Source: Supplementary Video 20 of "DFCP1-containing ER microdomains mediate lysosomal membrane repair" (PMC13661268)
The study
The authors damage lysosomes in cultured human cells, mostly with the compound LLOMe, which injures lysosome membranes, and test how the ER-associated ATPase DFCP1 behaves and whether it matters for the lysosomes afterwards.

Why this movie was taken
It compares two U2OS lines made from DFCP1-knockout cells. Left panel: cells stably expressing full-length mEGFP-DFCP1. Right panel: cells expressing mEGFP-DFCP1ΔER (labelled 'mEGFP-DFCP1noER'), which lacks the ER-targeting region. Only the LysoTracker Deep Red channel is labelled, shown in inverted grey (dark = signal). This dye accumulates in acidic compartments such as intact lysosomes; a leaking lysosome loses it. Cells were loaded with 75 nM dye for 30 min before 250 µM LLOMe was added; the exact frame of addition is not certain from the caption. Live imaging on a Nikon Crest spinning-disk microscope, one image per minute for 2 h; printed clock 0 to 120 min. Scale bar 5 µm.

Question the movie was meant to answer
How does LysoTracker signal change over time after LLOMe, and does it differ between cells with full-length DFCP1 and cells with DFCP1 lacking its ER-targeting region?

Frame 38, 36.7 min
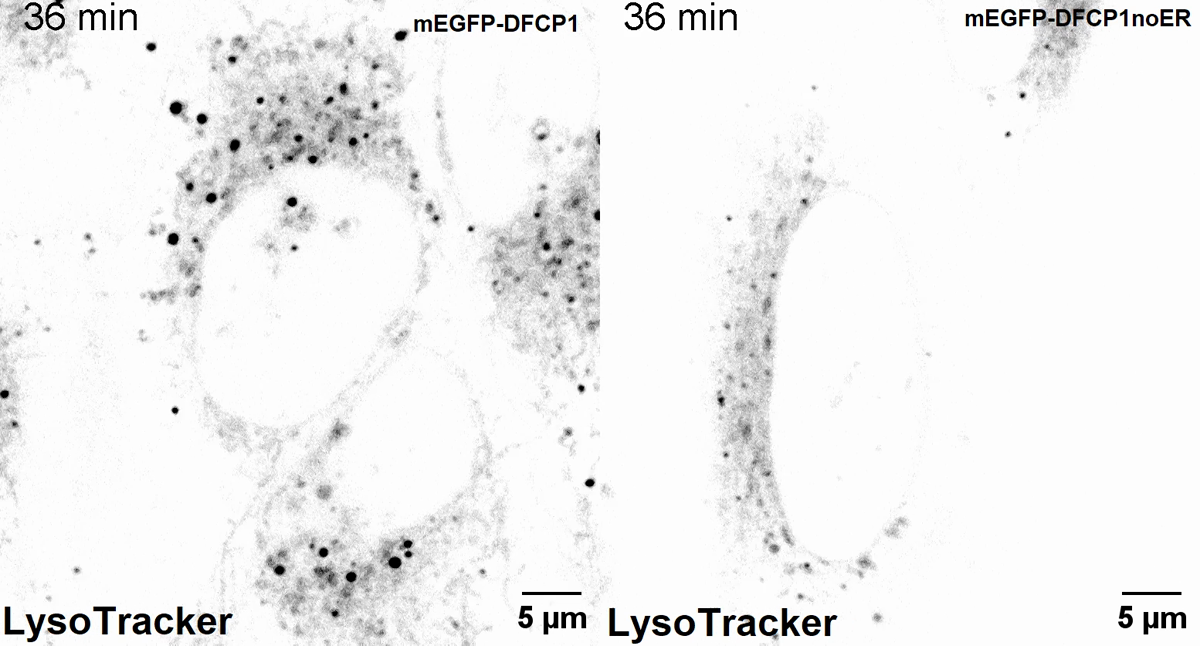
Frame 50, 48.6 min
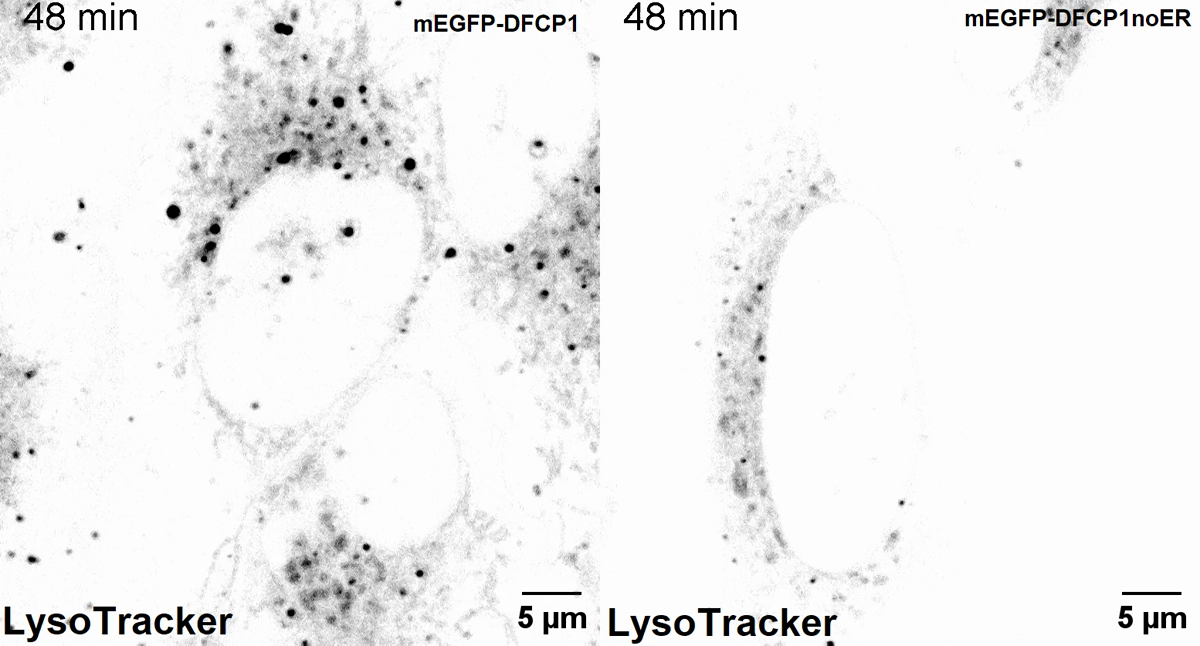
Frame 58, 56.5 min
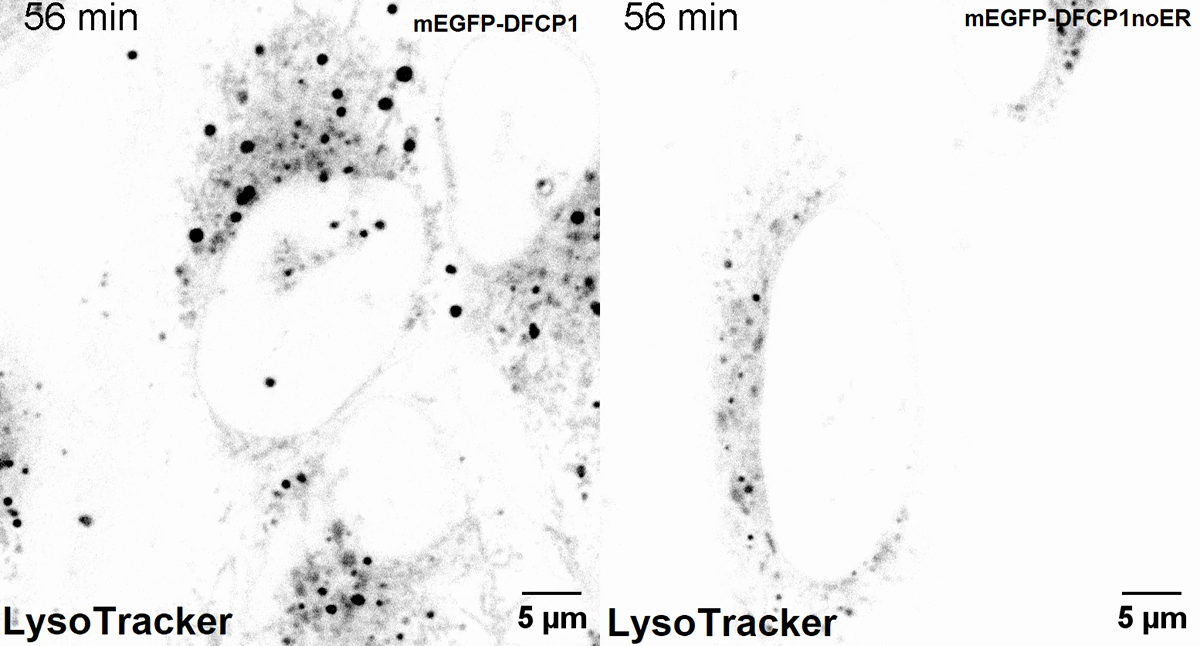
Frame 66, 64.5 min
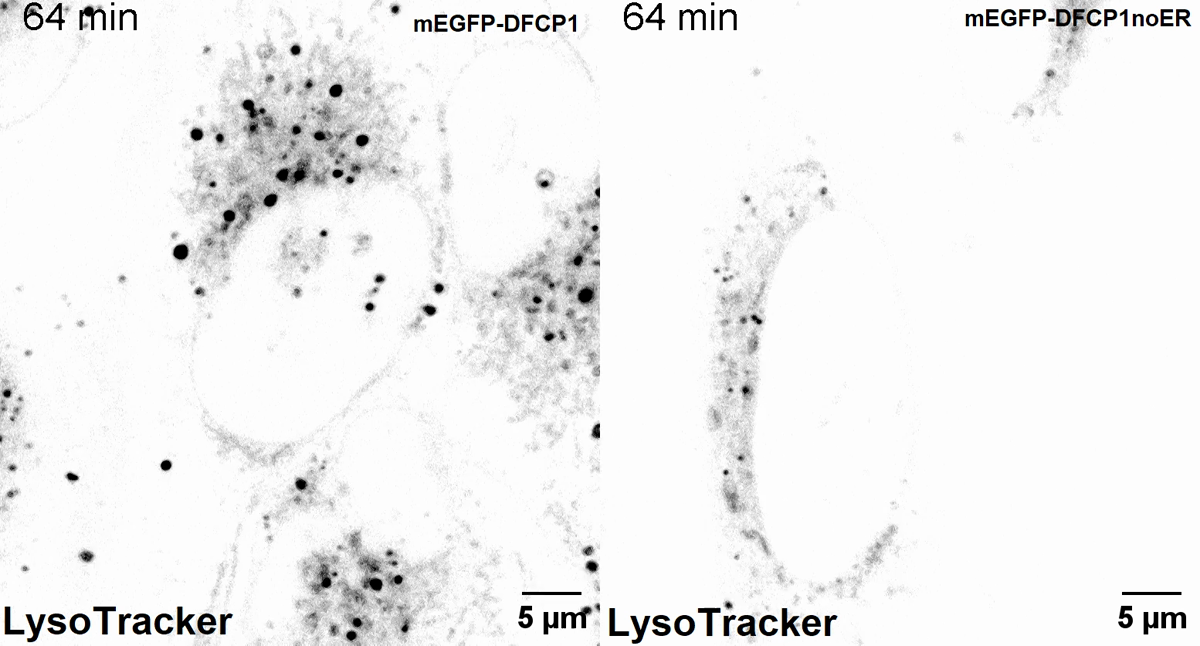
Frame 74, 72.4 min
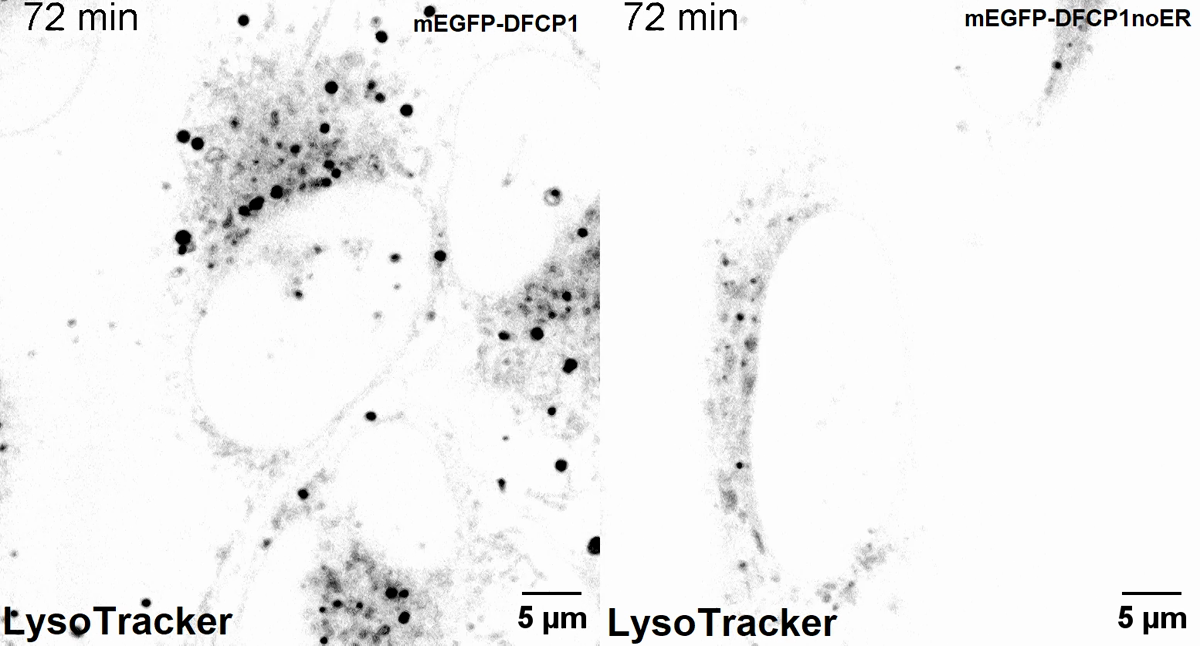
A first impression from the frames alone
A ring-shaped compartment carries a small mobile dark body and fills with LysoTracker over about an hour. Seen: a ring about 1.5 µm wide has a thin dye-bearing rim and a strongly loaded body that sits at different places along or inside it. Its lumen is nearly empty until about 56 min, then darkens progressively to 120 min. Small lysosomes nearby regain dye much sooner and to saturation. Known: LysoTracker is trapped only where a pH gradient exists, and injured lysosomes can swell. Inference: this is a swollen endolysosome that resealed but re-acidifies slowly, because its volume is large relative to its pump number, because of a residual leak, or because it is fed by a docked or enclosed acidic body. It offers a rare single-organelle readout of slow recovery in a population that otherwise looks all-or-none.

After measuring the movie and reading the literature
A wandering acidic body inside a slowly filling vacuole
In one cell after lysosome damage, a single 1.5-micrometre vacuole held a small dye-rich body that wandered round its inner wall, and after about an hour the vacuole's own interior gradually filled with the acid-seeking dye.

This is one organelle in one cell, and the tests that would identify it (LAMP1, ratiometric pH, fast z-stacks, bafilomycin) cannot be run on the files. What can be seen is clear. In the right-hand cell of the full-length DFCP1 panel, a pale vacuole about 1.5 µm across, with a stained wall and one dark body, can be followed from about frame 25 to the end.

The fitted radius stays at 9 px in almost all of 92 tracked frames. Lumen signal is near zero until about frame 57, then climbs from about 6 to 133 grey levels while cell haze rises 1.65-fold. Total dye breaks upward at frame 54, the wall at 57 and the lumen at 66. This is net dye uptake, not focus or haze. Late values are softened by blur and clipping.

The body is probably inside. In 47 of 47 frames (34-80) its centre stays within 6.2 px of the ring centre, inside the wall peak at 7-8 px, while it wanders through all quadrants. In frames 34-45 its inner edge bulges into the lumen, the opposite of a simulated crescent. Against this, it is elongated along the wall, the bulge weakens by frames 71-80, and at low threshold its outer edge reaches slightly beyond the ring. I put enclosure at about 80%.

The likeliest biology is a swollen endolysosome gaining acidity late around a dye-retaining body. Lysosome identity, injury, resealing and pH change are untested. A macropinosome or watery vacuole that matures is possible. The wall stays brighter than the opposite lumen, so wall-bound dye contributes. The body dims from 246 to about 225 in frames 81-100 and then recovers, which could be focus or transfer; since total dye more than doubles, transfer alone cannot fill the lumen.

The combination was found in 0 of 4 other LysoTracker movies. Two held hollow rings without a wandering body, and neither filled in about 30 min. Filling is therefore 1 of 3 rings, and nothing here bears on DFCP1.

The source text as searched counts foci and does not mention this structure; no figure was available to view. The nearest work shows vesicles moving inside enlarged lysosomes; others show LLOMe-swollen lysosomes with dense contents and population recovery of LysoTracker. What remains new is a single time course, a modest addition.

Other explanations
1. Separate acidic lysosome docked outside and moving over a vacuole (about 15%). For: one plane, 1-min sampling, edge slightly outside the ring at low threshold. Against: 0 of 47 frames with the body centre outside the rim.
2. Thick side of an acidic shell round an eccentric neutral inner vesicle, as in an amphisome (about 10%). For: rim brighter than lumen, body elongated along the rim, flattening of the inner edge by frames 71-80. Against: a simulated shell gives 3.8 px on axis and 2.0 px at the sides; measured in frames 34-45 is 2.4 and 4.1; a simulated ball gives 3.0 and over 5. Only one parameter set of each model was simulated.
3. Watery vacuole or macropinosome acidifying by maturation or fusion, not a repaired lysosome (about 15%). For: no marker and no secure link to a pre-LLOMe lysosome; vacuoles excluding LysoTracker are known (PMC11599563). Against: nothing decisive.
4. Focus, haze or display artefact for the filling (below 3%). Against: fixed radius, roughly 20-30-fold lumen rise against 1.65-fold haze rise.
5. Circle of separate bodies (below 2%). Against: continuous rim in rotated averages.
Rivals overlap; figures are judgements.

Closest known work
Nearest: PMC11151102 (opened at passages). SIM movies show intraluminal vesicles moving rapidly inside lysosomes enlarged with apilimod after monensin or nigericin. Same: mobile lumenal body in a swollen lysosome. Differs: drug, LAMP1/TRPML1/LC3 labels, no LysoTracker refill of a single organelle in the passages read.
PMC12871838 (opened at passages): LLOMe swells lysosomes; in neurons vacuole-like lysosomes contain dense fibrillar amyloid. Differs: cryo-ET and snapshots.
PMC7224388 (opened at passages): LysoTracker lost within a minute of LLOMe, pH restored within hours. Differs: population level.
PMC11599563 (opened at passages): watery LAMP1-positive vacuoles that exclude LysoTracker. Differs: no LLOMe, no refill.
PMC11698090 and PMC10702834: abstracts only.
Left as new: one time course of an LLOMe-treated, ring-shaped organelle with a stained mobile body and a later-filling lumen.

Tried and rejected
An automated growth fit of the early hole (frames 14-49) gave erratic radii, so no swelling rate is claimed. The first ring detector returned nothing; the replacement recovered the known ring in 26 of 39 sampled frames but also fires on haze texture, and main-movie candidates at the left cell and at (272, 587) were not convincing isolated rings. A right-panel ring is clear only around frame 94. A frame-difference correlation of lumen with haze came out undefined and is not used. A large dark body lies in the same area in frames 2-8 but cannot be linked to the later ring.

